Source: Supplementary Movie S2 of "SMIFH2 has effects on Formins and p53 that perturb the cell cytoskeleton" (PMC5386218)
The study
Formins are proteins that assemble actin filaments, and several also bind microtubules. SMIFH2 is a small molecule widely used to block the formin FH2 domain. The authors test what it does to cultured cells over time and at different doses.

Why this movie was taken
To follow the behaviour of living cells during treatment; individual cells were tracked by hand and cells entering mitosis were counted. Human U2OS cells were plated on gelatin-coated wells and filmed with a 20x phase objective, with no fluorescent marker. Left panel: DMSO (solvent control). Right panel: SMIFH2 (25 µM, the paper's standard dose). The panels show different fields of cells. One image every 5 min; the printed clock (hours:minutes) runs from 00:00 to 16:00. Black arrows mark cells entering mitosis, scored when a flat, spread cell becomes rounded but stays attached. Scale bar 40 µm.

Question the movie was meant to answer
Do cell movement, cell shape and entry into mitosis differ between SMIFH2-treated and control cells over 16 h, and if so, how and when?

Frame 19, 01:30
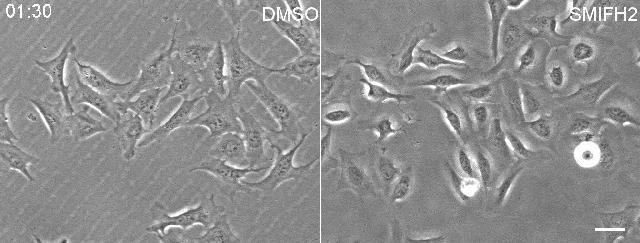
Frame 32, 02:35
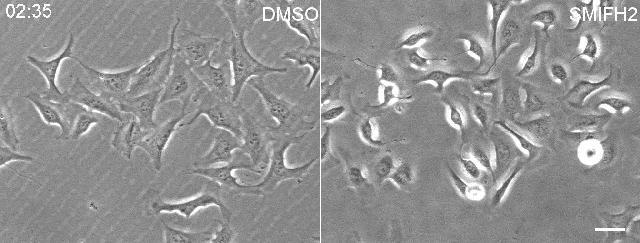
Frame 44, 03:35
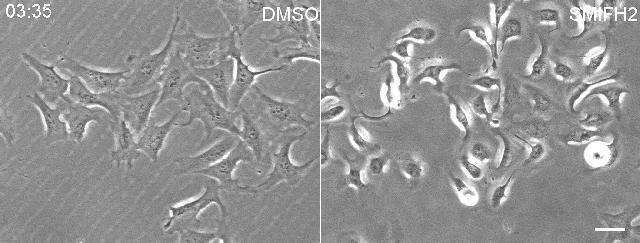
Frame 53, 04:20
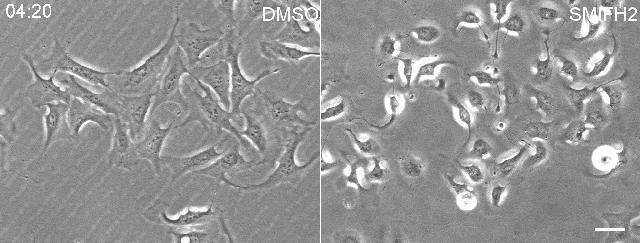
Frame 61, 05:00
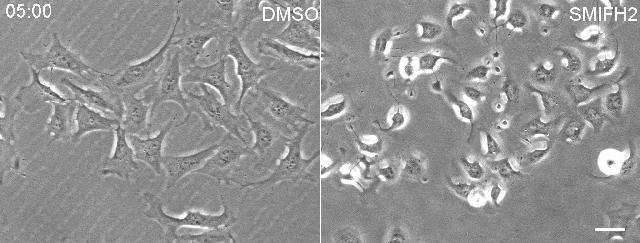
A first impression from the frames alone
Treated cells respond in phases: a lag of about an hour, near-collective collapse, then partial respreading without restored polarity. Seen: treated cells look near normal and post-mitotic daughters flatten in the first hour. Bodies then retract from about 01:10, thick bright edges plateau at 03:35-05:35, and many cells are smooth ovals or discs by 07:45-10:50. Known: actin turns over in seconds to minutes, so direct loss of FH2 activity might be expected to show sooner. Inference: the lag may reflect slow drug uptake, gradual wear of stable bundles and adhesions, or a slower off-target effect. The recovery may reflect drug decay or compensation by branched actin.

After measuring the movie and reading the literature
Drugged cells collapse late, then partly recover
After one dose of the formin blocker SMIFH2, most tracked cells in this field pulled in between about two and four hours and many later flattened again; the paper already reports the underlying cytoskeleton cycle and recovery and supports a drug-loss explanation with a re-dosing experiment.

The causes of the lag and of the recovery cannot be tested in this unmarked movie, and the one new idea I tested failed. What is seen is a real, drug-specific shape cycle whose meaning is mostly in the source paper already.

Thick bright edges appeared between about 1 h and 3.5-5 h around 10 of 13 tracked SMIFH2 cells and 0 of 20 DMSO tracks. Three SMIFH2 cells did not rise. Of nine risers followed to 9-11 h, seven lost halo, two did not, and only four returned to their starting level. Over the whole field the rise is half complete at about 2 h and 90% at about 3 h, holds to about 5 h, and declines by 9-11 h. Enlarged frames show bodies pulling in and leaving tails. This is one field, the SMIFH2 cells were hand-picked, and halo stands in for spread area.

Three details of the first reading need correcting. The collapse is staggered, with half-times of 1.75-3.6 h among risers. By eye, bodies already look more compact within the first hour. Several cells are elongated or have a broad front after about 12 h, so polarity does not stay lost.

The lag is not a silent drug. Fixed cells in Fig. 1A have weaker F-actin and a scattering Golgi at 1 h and hardly any microtubules at 2 h. Gradual failure of bundles and adhesions is my inference. The interval between drug addition and clock zero is not given in the Methods passages read.

For recovery, the authors replaced the drug medium every two hours and cells stayed collapsed (Fig. S1), and they concluded that SMIFH2 is broken down or inactivated inside cells. Drug level was not measured, repeated dosing also raises exposure, and mDia2 stays absent at 16 h, so compensation may contribute. Off-target action on p53 or myosins is credible.

Other movies agree only in part. Shrinkage and re-expansion appear in S1 and in the S4 control, which are the same cells. One p53-knockdown line shrinks little, the other not at all, and S6 shows no clear cycle. At 50 uM cells collapse and do not recover.

I asked whether the paper's migration peak could be passive carriage by retracting bodies. Displacement was larger during the halo rise than afterwards in only 6 of 13 cells, so I no longer favour it. What remains new is the timing and staggering of retraction, a small addition to a published cycle.

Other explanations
1. Slow off-target action (myosins, p53 loss), about 45% as a contributor, not exclusive. FOR: p53 and mDia2 fall at 1-2 h; SMIFH2 inhibits several myosins; p53-knockdown cells in S4 shrink less (few cells). AGAINST as sole cause: actin altered at 1 h. 
2. Slow uptake as main cause of the lag, about 10%. AGAINST: 1 h staining; 50 uM hardly shifts the 10% time (0.75 against 0.75-0.83 h), though the 25% time is earlier (1.08 against 1.33-1.67 h). 
3. Compensation by branched actin without drug loss, about 15%. FOR: mDia2 still absent at 16 h, lamellipodia at 4 h. AGAINST: re-dosing stops recovery. No Arp2/3 test exists here. 
4. Focus or handling artefact, under 3%: 0 of 20 DMSO tracks rise. 
5. Survivor bias, about 10% as a contributor: fragments seen, but 7 of 9 followed risers lose halo themselves.

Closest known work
NEAREST: PMC5386218 (source, opened): same cells, dose, cycle, recovery and re-dosing. Left as new: only the phase-contrast timing and staggering of body retraction. 
PMC10218792 (review, opened by passages): repeats the cycle and re-dosing, says intracellular SMIFH2 decays in 4-5 h; no shape timing in the passages read. 
PMC8121067 (opened by passages): off-target myosin inhibition; no 16 h shape cycle in the passages read. 
PMC9360399 (opened by passages): SMIFH2 derivatives; passages returned were only references. 
PMC11524191 (not opened, abstract): genetic loss of mDia1/3 in adherent fibroblasts, with a hyperstretched morphology; a different, chronic perturbation.

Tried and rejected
Passive-displacement idea: timing test gave 6 of 13 (4 of 10 risers), no better than chance. DMSO displacement: automatic tracks jump (match scores down to -0.02) and read faster than Fig. 3E, so only their halo is used, and it stays low even where tracks slip. Texture area as spread area: haloes make it rise during collapse. Raw frame difference and decorrelation: jitter and unequal panel noise. Searches for another SMIFH2 shape time course found only the source and its review.

